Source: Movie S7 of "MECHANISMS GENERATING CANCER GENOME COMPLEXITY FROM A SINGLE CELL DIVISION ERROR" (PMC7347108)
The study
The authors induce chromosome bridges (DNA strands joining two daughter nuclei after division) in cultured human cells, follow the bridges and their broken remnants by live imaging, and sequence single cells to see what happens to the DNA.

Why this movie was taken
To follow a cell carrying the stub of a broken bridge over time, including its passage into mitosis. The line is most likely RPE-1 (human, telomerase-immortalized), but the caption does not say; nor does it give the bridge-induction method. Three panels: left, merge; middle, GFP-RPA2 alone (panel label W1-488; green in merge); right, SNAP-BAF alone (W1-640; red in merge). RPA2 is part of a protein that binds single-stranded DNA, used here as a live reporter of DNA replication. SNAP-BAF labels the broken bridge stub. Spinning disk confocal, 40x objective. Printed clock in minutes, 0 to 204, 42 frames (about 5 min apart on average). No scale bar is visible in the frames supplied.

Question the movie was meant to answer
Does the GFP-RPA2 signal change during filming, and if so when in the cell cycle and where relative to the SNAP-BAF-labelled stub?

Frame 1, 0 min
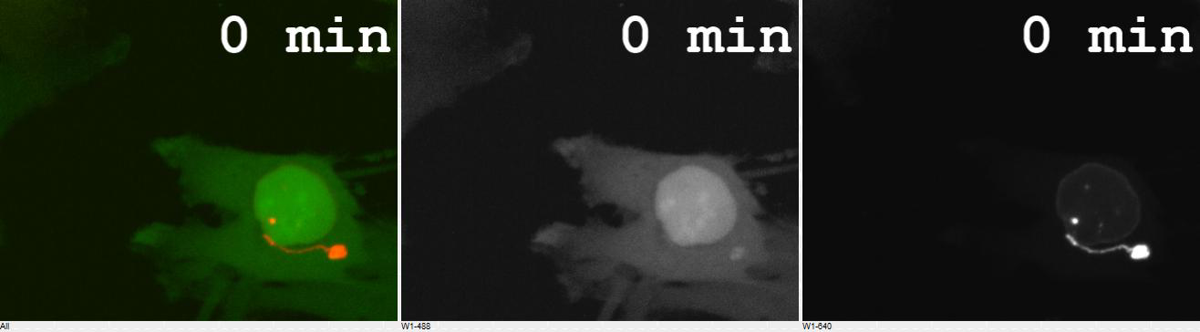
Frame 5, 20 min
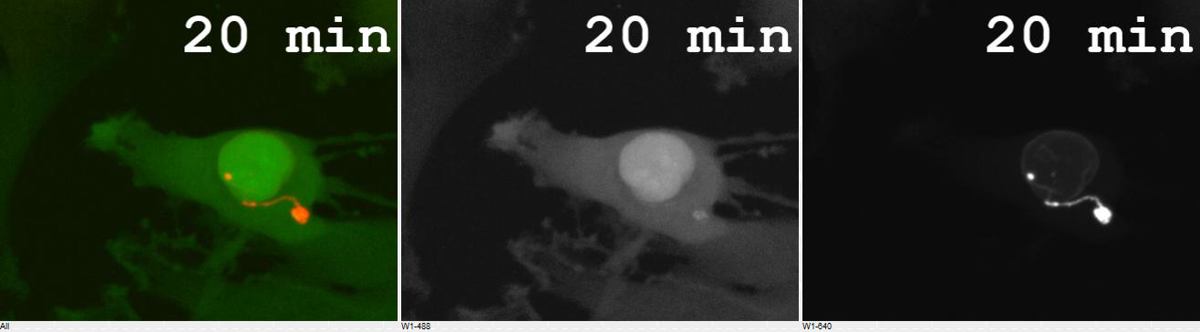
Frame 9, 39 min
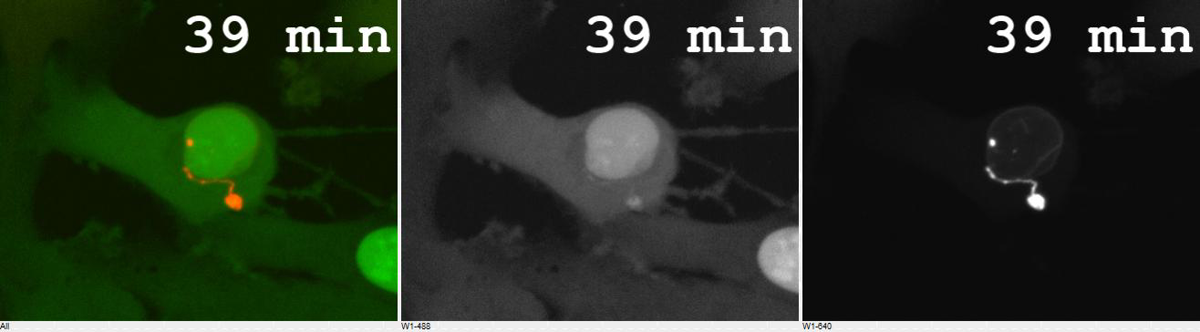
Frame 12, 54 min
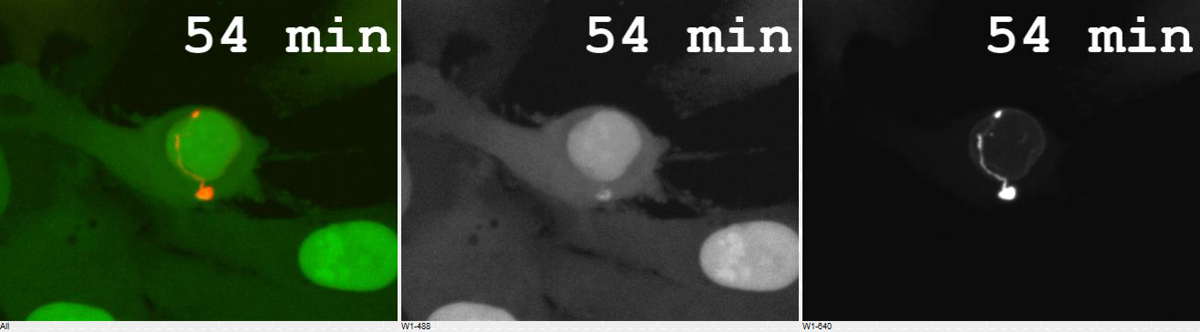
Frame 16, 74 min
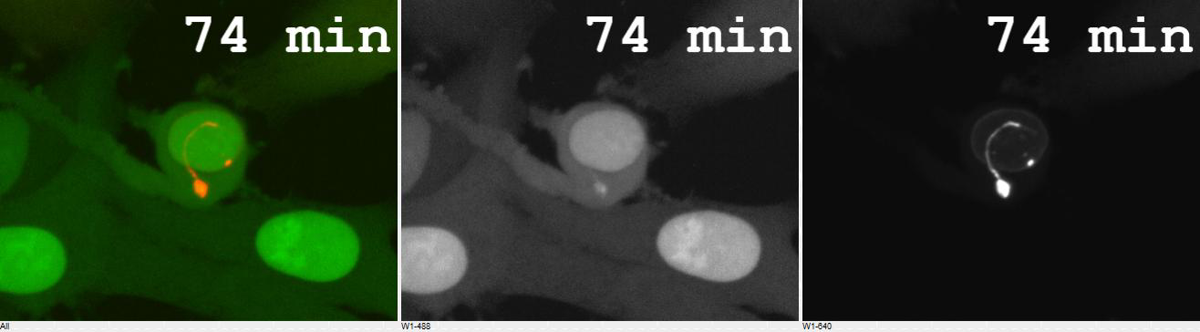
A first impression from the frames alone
Terminal mass builds RPA2 above the nuclear level in interphase, then loses it when the nucleus opens. Seen: RPA2 at the mass rises slowly from 0 min, matches the nuclear level near 54 min, exceeds it by 64-74 min, and nearly vanishes at 85 min before a new focus forms at 89-94 min. Inference: there may be two separate RPA2 events on the same DNA. The first behaves like a releasable pool, perhaps in a partly enclosed, import-competent compartment at the end of the stub. The second behaves like bound protein. If so, heavy BAF on this mass does not mean fully exposed DNA. The shrinking of the mass could contribute by crowding, and defocus at 85 min could exaggerate the loss.

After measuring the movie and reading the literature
Bridge stub gains, drops, then regains RPA2
In the one cell filmed, a clump of DNA at the end of a broken chromosome bridge slowly collected the single-strand-DNA-binding protein RPA2 before division, lost nearly all of it when the nucleus opened, and collected it again as a smaller, brighter spot within five to ten minutes.

Tests that would identify the cause (import reporter, membrane marker, photobleaching, ssDNA readout) cannot be run here, and the only comparison movie does not show the same behaviour. What follows rests on one stub in one cell.

A broken chromosome bridge leaves a stub, here a thin thread ending in a BAF-rich mass in the cytoplasm. The paper uses this movie to show RPA2 appearing on the stub after mitotic entry. The first reader noticed that the mass already carried RPA2 before that, and lost it first.

The observation holds, with limits. From 0 to 64 min the brightest part of the mass rises from 113 to 153 units while the nuclear median stays at 138-143 and nearby cytoplasm gains about ten. It passes the nuclear median at 54-59 min, but the mass as a whole averages at most about 115 and the nucleus has spots just as bright. Total excess rises by about half, so shrinkage alone does not explain it; yet it declines from 64 to 79 min, before nuclear opening. At 85 min, when most nuclear RPA2 has escaped into the cell, mean excess at the mass falls from 27 to 3.7. That is near, not proven complete, loss: 4-6% of control discs in the same cell reach that value, whereas none does at 64-79 min. BAF still marks the mass and RPA2 is detectable on the thread in that frame, so defocus is unlikely but not excluded by a single frame. A smaller focus appears at 89 min and passes 220 by 110 min. Bleed-through is small.

The interpretation is partly supported. A labile first pool followed by fresh loading fits. A compartment is untested. In Movie S8, one intact micronucleus holds far less RPA2 than the nucleus, gains some as the nucleus drains, and goes into its burst without falling to background. That argues against a general release rule, but it is a different structure, so it does not rule out a compartment here. Retention on DNA with displacement at mitotic entry is slightly favoured because the signal is patchy; it is equally untested, and mitotic RPA70 phosphorylation elsewhere barely alters DNA binding.

The paper partly contains this. Fig. 6B plots RPA on G2 bridges around or above nuclear level, and Fig. S13A shows this very mass with RPA2 in G2, but skips the near-empty frame. Interphase ssDNA on bridges is already described. What remains is the order of events in one cell. Key primary papers were not readable.

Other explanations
1) Import-competent compartment releasing a soluble pool at envelope breakdown, about 0.35. For: loss coincides within 5 min with escape of nuclear RPA2. Against: patchy signal, peak above nuclear median. In S8 the micronucleus was 45-62 while the nucleus was 116-122, rose to 75-79 as the nucleus drained, then 106 and 172, without falling to background (frame 8 is mis-tracked). Not excluded.
2) Crowding or shrinkage alone, about 0.1. BAF area falls 164 to 132 px, but aperture excess also rises about 57% by 64 min; compaction may explain 64-79 min, when peak is flat and sum falls.
3) Defocus or projection effect at 85 min, about 0.1. Seven slices at 1 um were taken, BAF mass and thread RPA2 are visible in that frame. But the movie is not stated to be a projection, the cell rounds between frames and only one frame shows the minimum.
4) The 89 min focus is the old pool condensed, about 0.1. Requires it to be nearly invisible at 85 min; the weak residue (+3.7) leaves this open.
5) Cross-talk, under 0.05, though clipping prevents an exact bound.
6) Rounding and cytoplasm rise: contributes about 12 of 36 units; cannot explain the rest.

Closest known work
Nearest opened: PMC7347108 (source). Same: RPA on G2 bridges and the mitotic burst, including this cell. Left as new: the single-cell order of rise, near-complete loss, regain, n = 1.
PMC8160109 (opened, passages): review; TREX1 reaches bridges after nuclear rupture and makes ssDNA in interphase. Same: a known reason for interphase RPA on bridge DNA. Differs: no terminal mass, no mitotic-entry loss.
PMC10212944 (opened, passages): Aurora B phosphorylates RPA70 in mitosis with DNA binding not severely affected, which does not support general stripping. It cites Anantha 2008, on RPA phosphorylation and mitotic exit.
PMC10307639 (opened, passages): micronuclear envelopes disassemble efficiently in mitosis; CIP2A, not RPA, followed.
PMC10113159 (abstract only): RPA condensates.
Not readable: identifiers tried from memory for Maciejowski 2015, Anantha 2008 and Maciejowski 2020, so the literature check is incomplete.

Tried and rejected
Mask-based integrated intensity: replaced by a fixed aperture because the mask shrinks. First thread cross-talk test: included pixels outside the cell, redone in a check. First emptiness test: five discs partly on brighter former nuclear territory; replaced by a check, which weakened 'no excess' to 'near-complete loss'. Whole-cell conservation: segmentation unstable, not used; its spot list hit the neighbouring nucleus. RPA2/BAF ratio: BAF clipped. Bleaching and gain drift: nucleus flat. S1-S6 have no RPA channel by caption, not opened.

